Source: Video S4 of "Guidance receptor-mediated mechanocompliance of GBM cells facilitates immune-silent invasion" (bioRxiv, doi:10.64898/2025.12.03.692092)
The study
The authors delete the guidance receptors Plexin-D1 and Plexin-B2, singly or together, in patient-derived human glioblastoma stem cell (GSC) lines using CRISPR/Cas9. They test effects on cell shape, membrane, migration and interaction with immune cells.

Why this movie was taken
It is part of the live-imaging comparison of control and double-knockout cells, and is an additional example alongside two similar movies. Human SD2 GSCs are cultured on laminin-coated dishes. Left panel: control (Ctrl; the paper's controls carry Cas9 with a guide RNA against GFP). Right panel: PB2-PD1 DKO, with both Plexin-B2 and Plexin-D1 knocked out. Live dyes: NR12A (red) labels cell membrane, SPY-tubulin (green) labels tubulin, MitoTracker (blue) labels mitochondria. Confocal imaging. The printed clock runs from 00h00 to 05h01; the frame interval is not stated for this movie (about 2 min, judging from the number of distinct frames). Scale bar 20 µm.

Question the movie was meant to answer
How do cell shape, membrane, and the distribution of tubulin and mitochondria compare over time between control and double-knockout cells?

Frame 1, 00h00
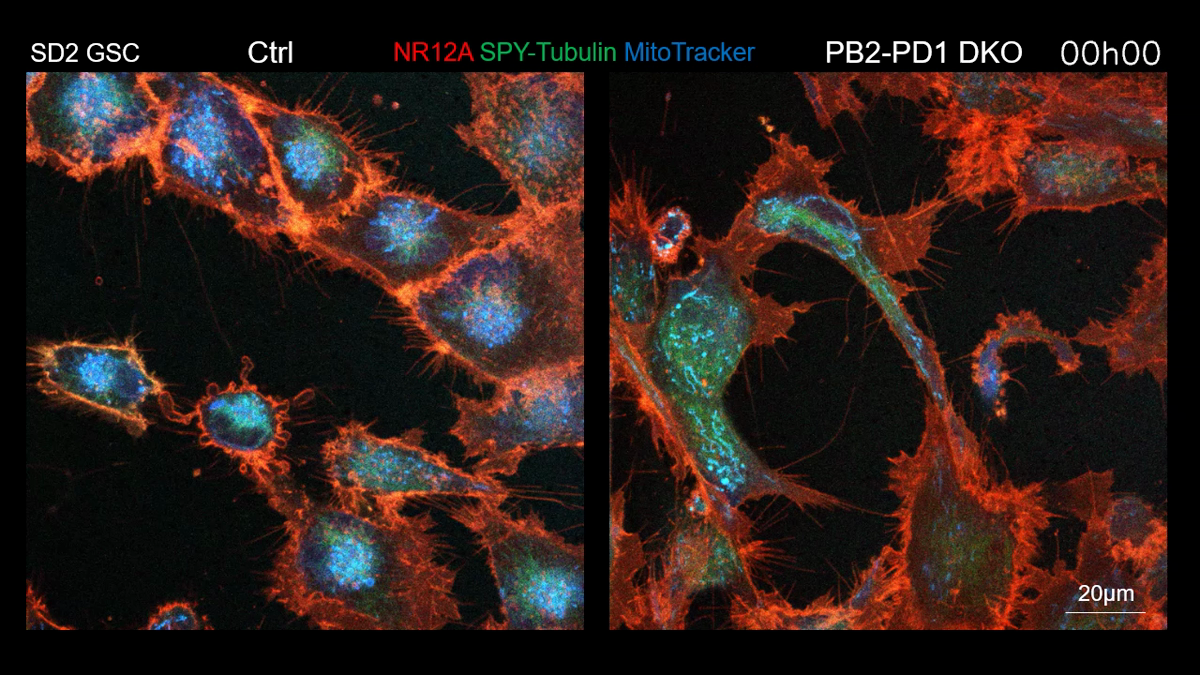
Glioblastoma stem cells crawl on laminin by gripping it, probably mainly through integrins, while actin pushes the edge forward and actomyosin pulls the rear. Microtubules, usually organised near the centrosome, brace the cell and serve as tracks on which motors spread or gather mitochondria. Plexins inactivate Rap, an activator of integrin adhesion (PMC3787391), and in GSC lines Plexin-B2 lowers cell adhesiveness (PMC7846610). Deleting Plexin-B2 and Plexin-D1 together tests whether these cells need that control to coordinate membrane, cytoskeleton and organelles.

The two populations already differ. Most control cells are compact and polygonal, abutting neighbours along NR12A-rich borders, and their mitochondria gather in a dense central cluster around or over the tubulin signal. One control cell is rounded and fringed with looping membrane protrusions, perhaps because it is weakly attached. Several knockout cells are stretched instead: an arched process carrying tubulin and a line of mitochondria runs between spread, spiky lamellae, and a large neighbour holds separate, thread-like mitochondria dispersed through its body and narrow extension. This fits cells whose ends stay anchored while the middle is drawn out, perhaps from poor rear release or altered tension. A small, curved, mitochondria-rich knockout piece lies apart from its neighbours and may be a detached fragment or part of a thin cell. A rounded body with mitochondria around dark cavities sits beside the large cell, perhaps a dying or vacuolated cell. One frame cannot show how these shapes arose.

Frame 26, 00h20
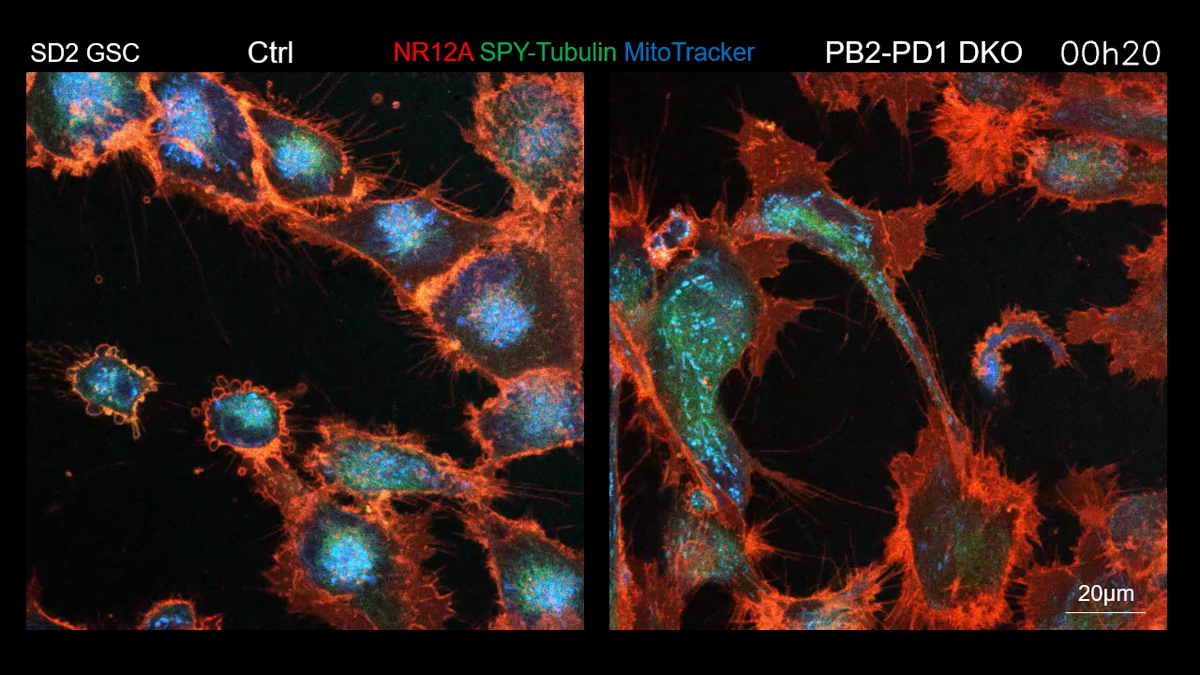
The isolated control cell lets go of laminin and rounds up. Its elongated outline pulls in gradually, leaving thin retraction fibres on the side it vacates, and by 00h20 small membrane blebs ring its edge. Actomyosin contraction is probably outpacing adhesion: raised internal pressure would lift NR12A-labelled membrane off the cortex as blebs. Its already rounded neighbour draws in its long loops and replaces them with shorter blebs, so high contractility now looks at least as likely as the weak attachment I suggested. Preparation for division or light stress could also produce this, and with no DNA marker I can't choose between them.

The knockout cells hold their stretched form. The arched process straightens and thins slightly, yet both ends keep their spread lamellae, which supports persistent anchorage under tension. Mitochondria in the large neighbour stay dispersed as separate threads, while those of the attached control cells remain centrally clustered, so this difference in organelle layout is stable over 20 minutes.

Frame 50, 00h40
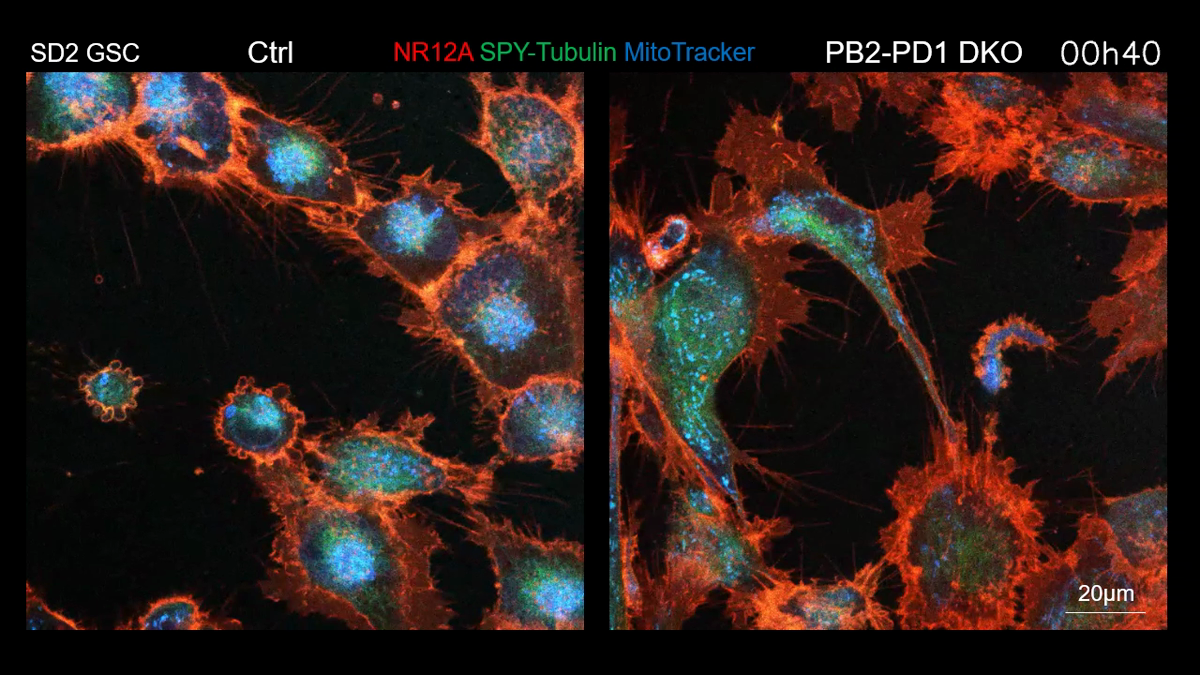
Control cells stay compact and keep remodelling their contacts. Along the chain, neighbours draw back from shared borders, opening small gaps bridged by NR12A-rich strands. One elongated member shortens into a polygon as its long link thins, probably because contraction overcomes weaker contacts. The isolated rounded cell shrinks further in outline while its blebs keep changing shape, which supports continuing cortical contraction, although lifting out of the focal plane would also make it look smaller. Its mitochondrial signal is reduced to a few patches, so stress or early death is possible. Its blebbing neighbour persists.

In the knockout, the arched cell spreads its upper lamella, which carries short NR12A-rich ridges, while its process thins to about 4 µm, consistent with stretching under tension. The process tapers onto a cell with its own body, so the lower lamella I assigned to it may belong to that neighbour. From about 00h35 this neighbour sends a beaded, NR12A-rich strand across the bare gap toward the curved piece, probably as a protrusion from its edge. The piece had no visible link to it before, which favours a detached fragment, although its blurred lower end may rise out of focus. The large cell's mitochondria keep their mix of dots and threads, so their network is not obviously fragmenting.

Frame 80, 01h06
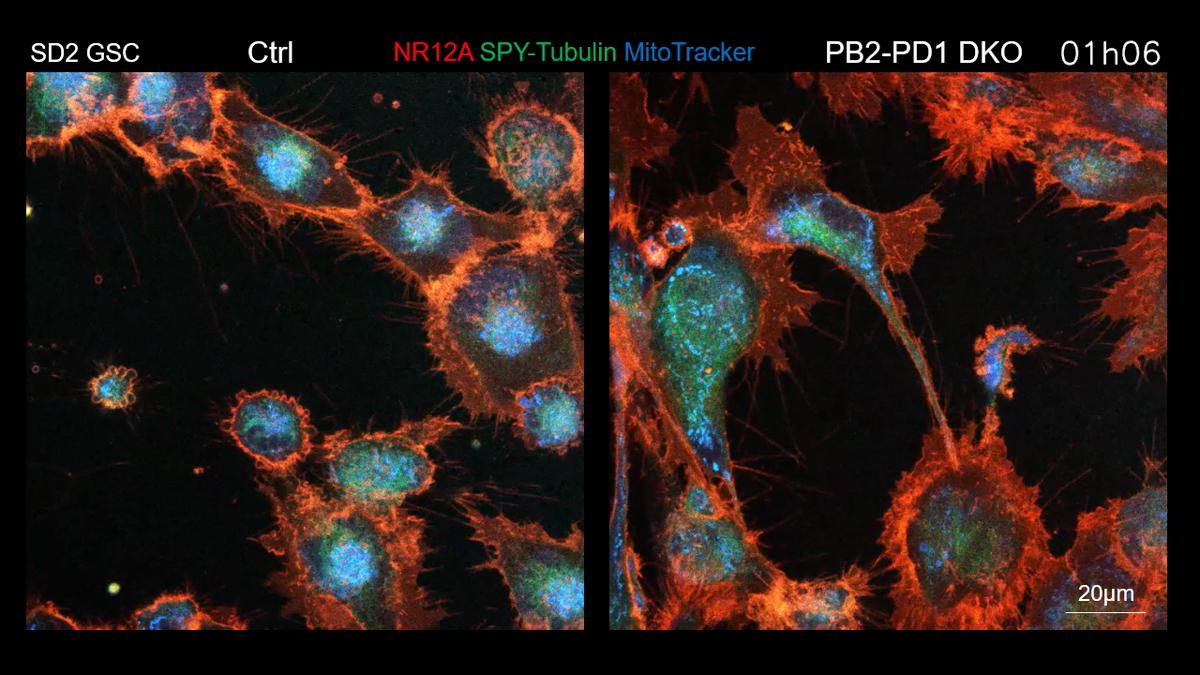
Control cells shift between spreading and contraction without changing their organelle layout. The large polygonal cell pushes a broad lamella into the open space after about 00h51, most likely by actin polymerisation gripping fresh laminin. Its smaller neighbour does the opposite, pulling away from their shared border and rounding into a blebbing cell. The oval, tubulin-rich cell draws in its pointed end as that contact fails. Mitochondria in the spread chain cells stay centrally clustered even as the lamella grows, so spreading alone doesn't disperse them. The isolated rounded cell briefly throws out a large bleb, then shrinks to roughly a quarter of its starting area, keeping early death possible.

The knockout cell's long process holds, so its anchorage outlasts an hour of apparent stretching. Its large neighbour narrows toward its tail, where thread-like mitochondria remain. The curved piece shortens into a compact, lobed form and leaves fine retraction fibres on the laminin it vacates, so it still contracts and adheres. The strand from the cell below thickens and reaches it by about 00h56. Because the strand grew from the cell's side, contact with a free fragment now looks more likely than a retracting extension, though a link above the focal plane remains possible.

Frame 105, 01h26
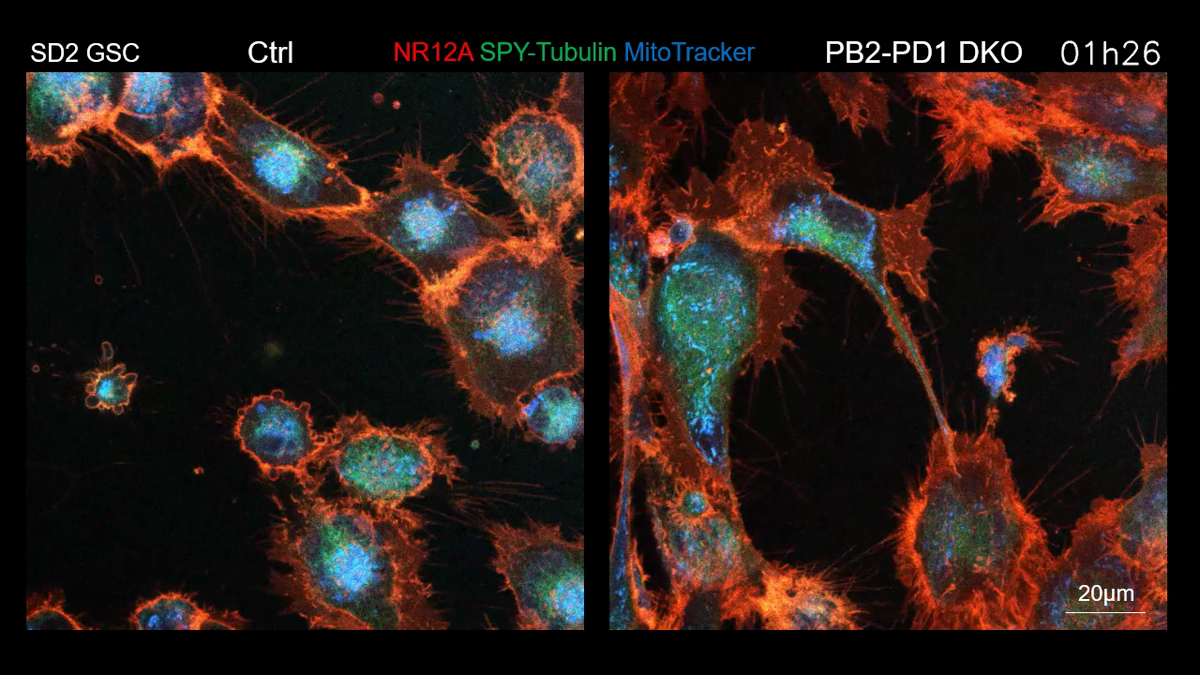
Control cells contract at some edges while spreading at others. The large polygonal cell withdraws its outer flank by about 01h16, and NR12A-rich folds pile up at the corner it shares with its chain neighbour, as if slack membrane gathers where a contact still holds. That neighbour pushes a new lamella from its free side by 01h26. The large cell's lower edge stays spread against the small rounded cell, so its earlier advance was not sustained on every side. The oval cell finishes drawing in its pointed end, while its mitochondria stay scattered through its tubulin signal. Central clustering is therefore not universal among controls. The isolated rounded cell still extends looped blebs, so its membrane remains active.

In the knockout, the cell receiving the long process narrows and elongates toward that contact, which suggests its other margins retract while the shared attachment bears tension. The process holds, bowing slightly. The strand linking this cell to the lobed piece thins as the cell's edge withdraws, so the contact is weak. Beside the large cell, the vacuolated body condenses: one half becomes a dense NR12A-rich ball by 01h16, fitting a dying cell or shed material compacting. In the large cell, thread-like mitochondria become more prominent in the tail, perhaps through transport along microtubules, though focus could contribute.

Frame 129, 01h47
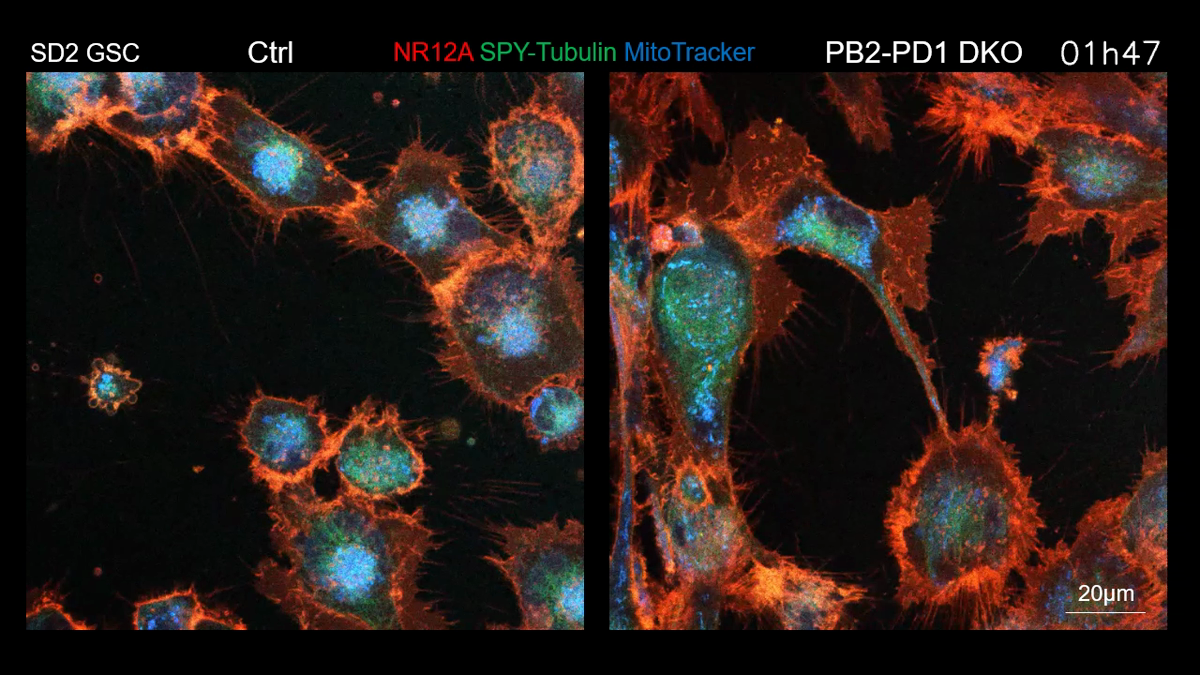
The knockout cell that receives the long process loses its taper and rounds out. Its shoulder beneath the contact withdraws, and by 01h47 a ring of NR12A-rich ruffles and folds surrounds its body, as if the edge retracts on most sides and membrane gathers there. The process stays attached, its tip still lying over the cell's margin, so my idea that tension through this contact was elongating the cell is weakened: it rounds without the link breaking. Inside the process, the farthest group of mitochondria, nearly still since about 01h06, starts moving back toward its own cell body from about 01h36. Organelles are therefore leaving the tip although the membrane stays attached, and they do not enter the neighbour. Small membrane fins appear along the process, so this is an active extension as well as a stretched cable. The lobed piece keeps its thin contact strand.

Among controls, the small rounded cell regains a polygonal, spiky outline and renews contact with its neighbours, showing that its rounding was reversible and probably reflected shifting adhesion and contractility, not death. The oval cell rounds up, leaving retraction fibres on its outer side. Mitochondria stay clustered in the spread chain cells.

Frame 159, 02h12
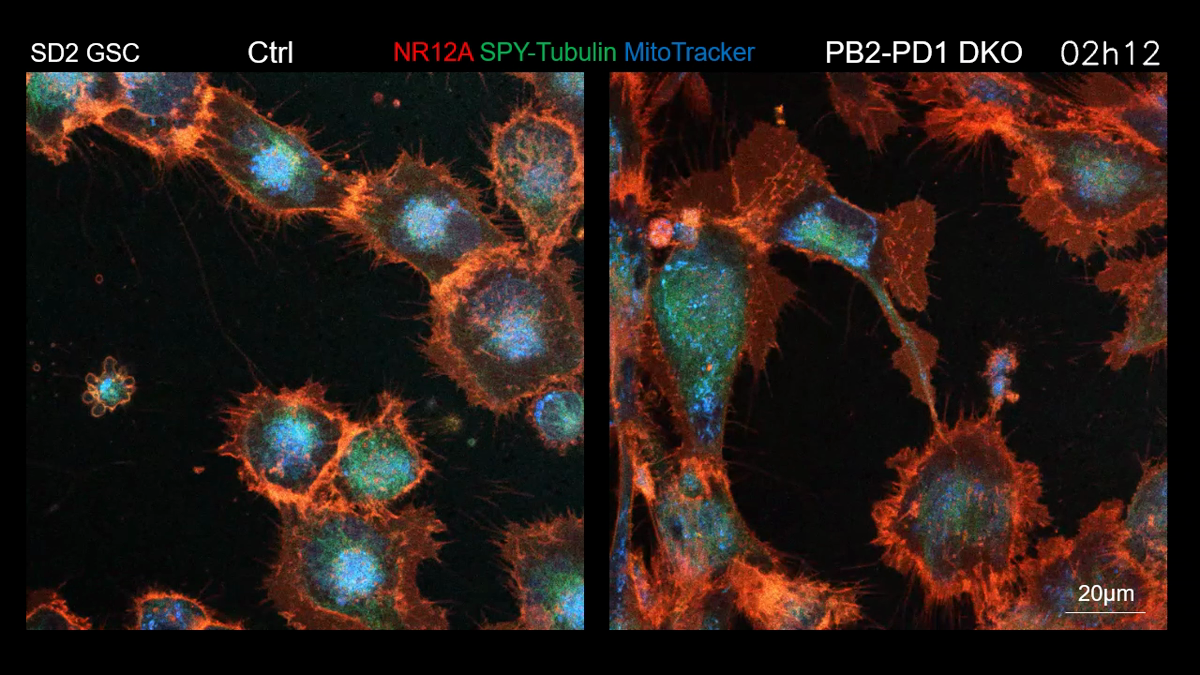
The knockout cell's long process now grows a side lamella. One of the small fins noted earlier broadens from about 01h57 into a spiky triangular sheet partway along the shaft, with little tubulin or mitochondrial signal beyond the shaft itself. Local actin polymerisation and new laminin adhesions probably drive it, so protrusion isn't confined to the cell's ends and the process is more than a passively stretched cable. Meanwhile the farthest mitochondria keep withdrawing, about 6 µm in 25 minutes, past the new sheet. That is far slower than usual motor-driven runs, so retreat of the whole inner core is as likely as transport. The receiving cell, which I described as retracting on most sides, re-extends broad, lobed ruffles while the contact holds. The knockout cell at the upper right also flattens its spiky margin into wider lamellae.

Control cells tighten contacts instead: the small polygonal cell enlarges, presses against its oval neighbour and closes the gap between them, while mitochondria in the chain cells stay centrally clustered. The isolated rounded cell inflates petal-like blebs, but neither its size nor its mitochondrial signal has clearly fallen since about 01h06, so it has settled into a blebbing state and is not visibly dying.

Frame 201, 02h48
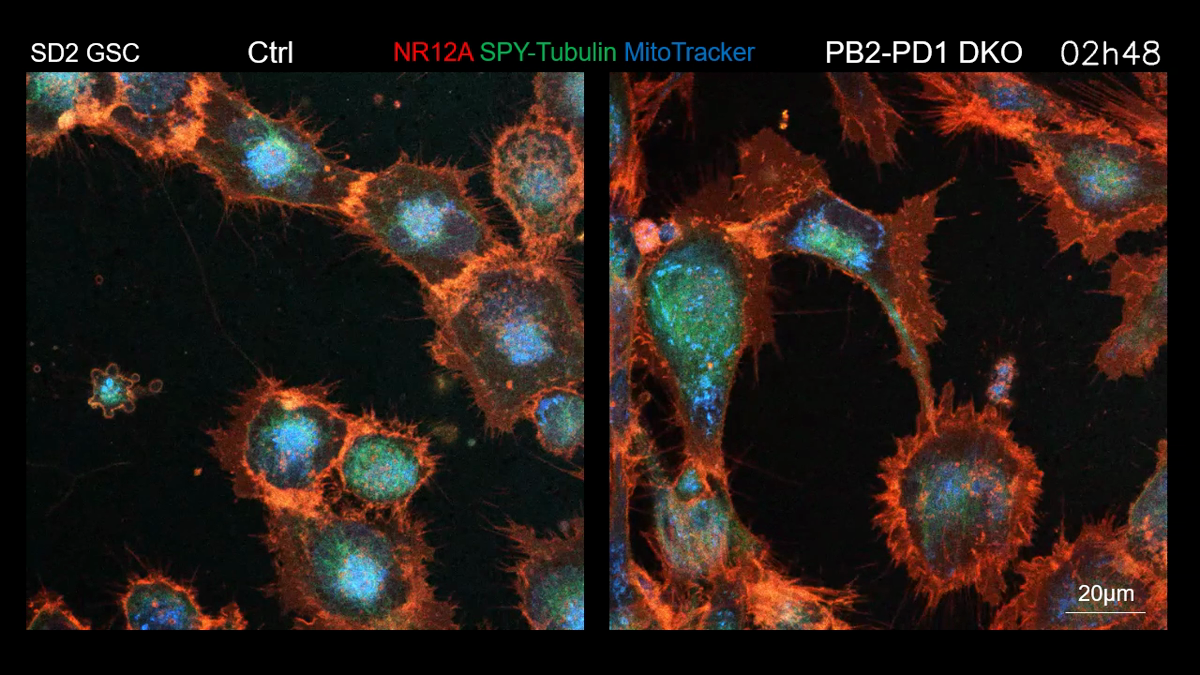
The knockout cell receiving the long process rounds again, and quickly. It keeps angular, ruffled lobes until about 02h38, then by 02h48 these have shortened into an even fringe of radial, NR12A-rich spikes and folds. Cortical contraction is probably outpacing protrusion around the whole edge while many small adhesions hold, so the re-extension I described was temporary. NR12A-positive puncta have become more numerous over its body since about 02h00; a related Nile Red probe is internalised into recycling endosomes (PMC5681288), so membrane uptake is likely. The lobed piece shrinks to a cluster of small vesicle-like lobes and has lost most of its mitochondrial signal, which fits a fragment that is breaking down.

Along the process, the side lamella narrows on its outer flank as the lamella from the cell body advances down the shaft to meet it, forming a nearly continuous sheet. Protrusion therefore moves along the shaft, while tubulin and mitochondria stay confined to its core and the farthest mitochondria continue to retreat. The large neighbour becomes more teardrop-shaped, with elongated mitochondria in its tail.

Control chain cells change little, and their mitochondria remain central. The oval cell loses its remaining corner and rounds fully, while its polygonal neighbour spreads on its free side and gathers membrane there into a bright NR12A-rich patch.

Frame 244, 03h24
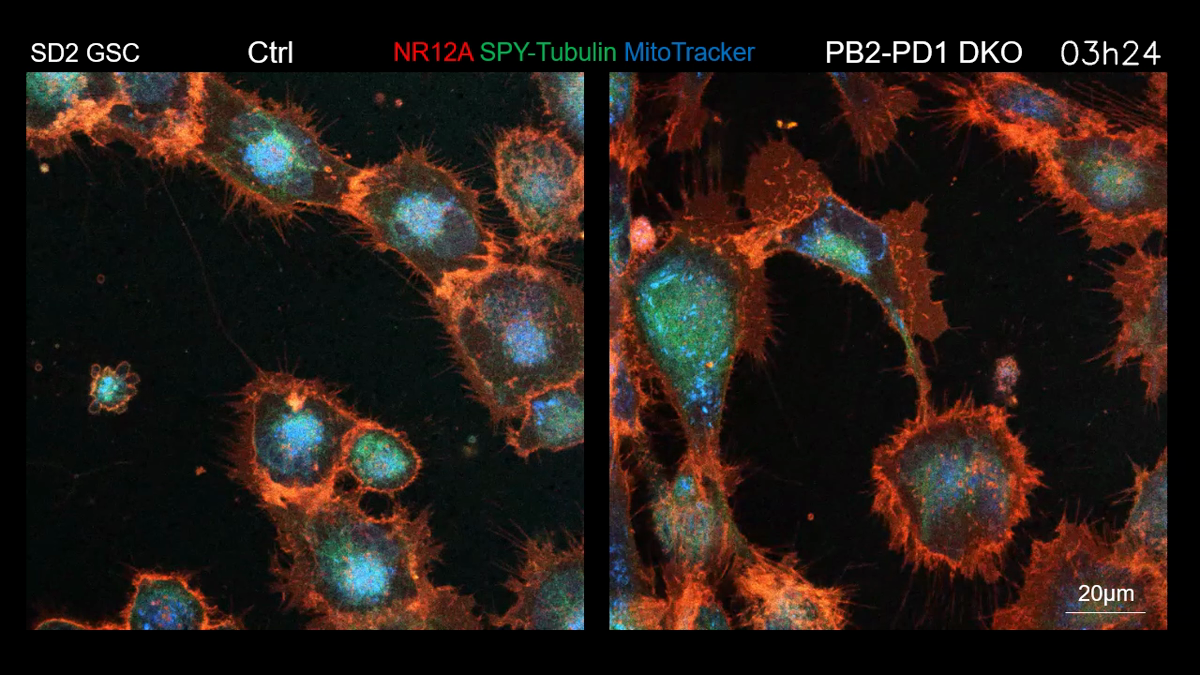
The knockout cell that receives the long process begins to move as a polarised cell. From about 03h02 its rear, opposite the contact, withdraws about 4 µm and leaves retraction fibres on the laminin, while the contact side stays put. Its even radial spikes give way to broader, polygonal ruffled lobes, so its edge is not simply contracting all round. Actomyosin probably pulls the rear in; traction through the process could also help. The farthest mitochondria in the process approach its base, about 7 µm farther back than at 02h48. The process's lamella draws up from its lower shaft, which becomes thin and uneven, and the short NR12A-rich ridges already present on the lamellae, probably folds, persist. The upper-right cell also withdraws its broad lamellae.

The control cells trade ground at a shared border. The small cell beside the large polygonal cell is rounded until about 03h04, grows irregular ruffles by 03h09, and flattens into an angular lamella by 03h24. The large cell meanwhile withdraws the lower lamella next to it, so the two changes may be coupled, perhaps through contact signalling or competition for laminin. The rounded oval cell tightens, losing most of its outer fibres, and a membrane-rimmed gap opens between it and the cell below as contraction probably outpaces adhesion. The isolated blebbing cell is unchanged.

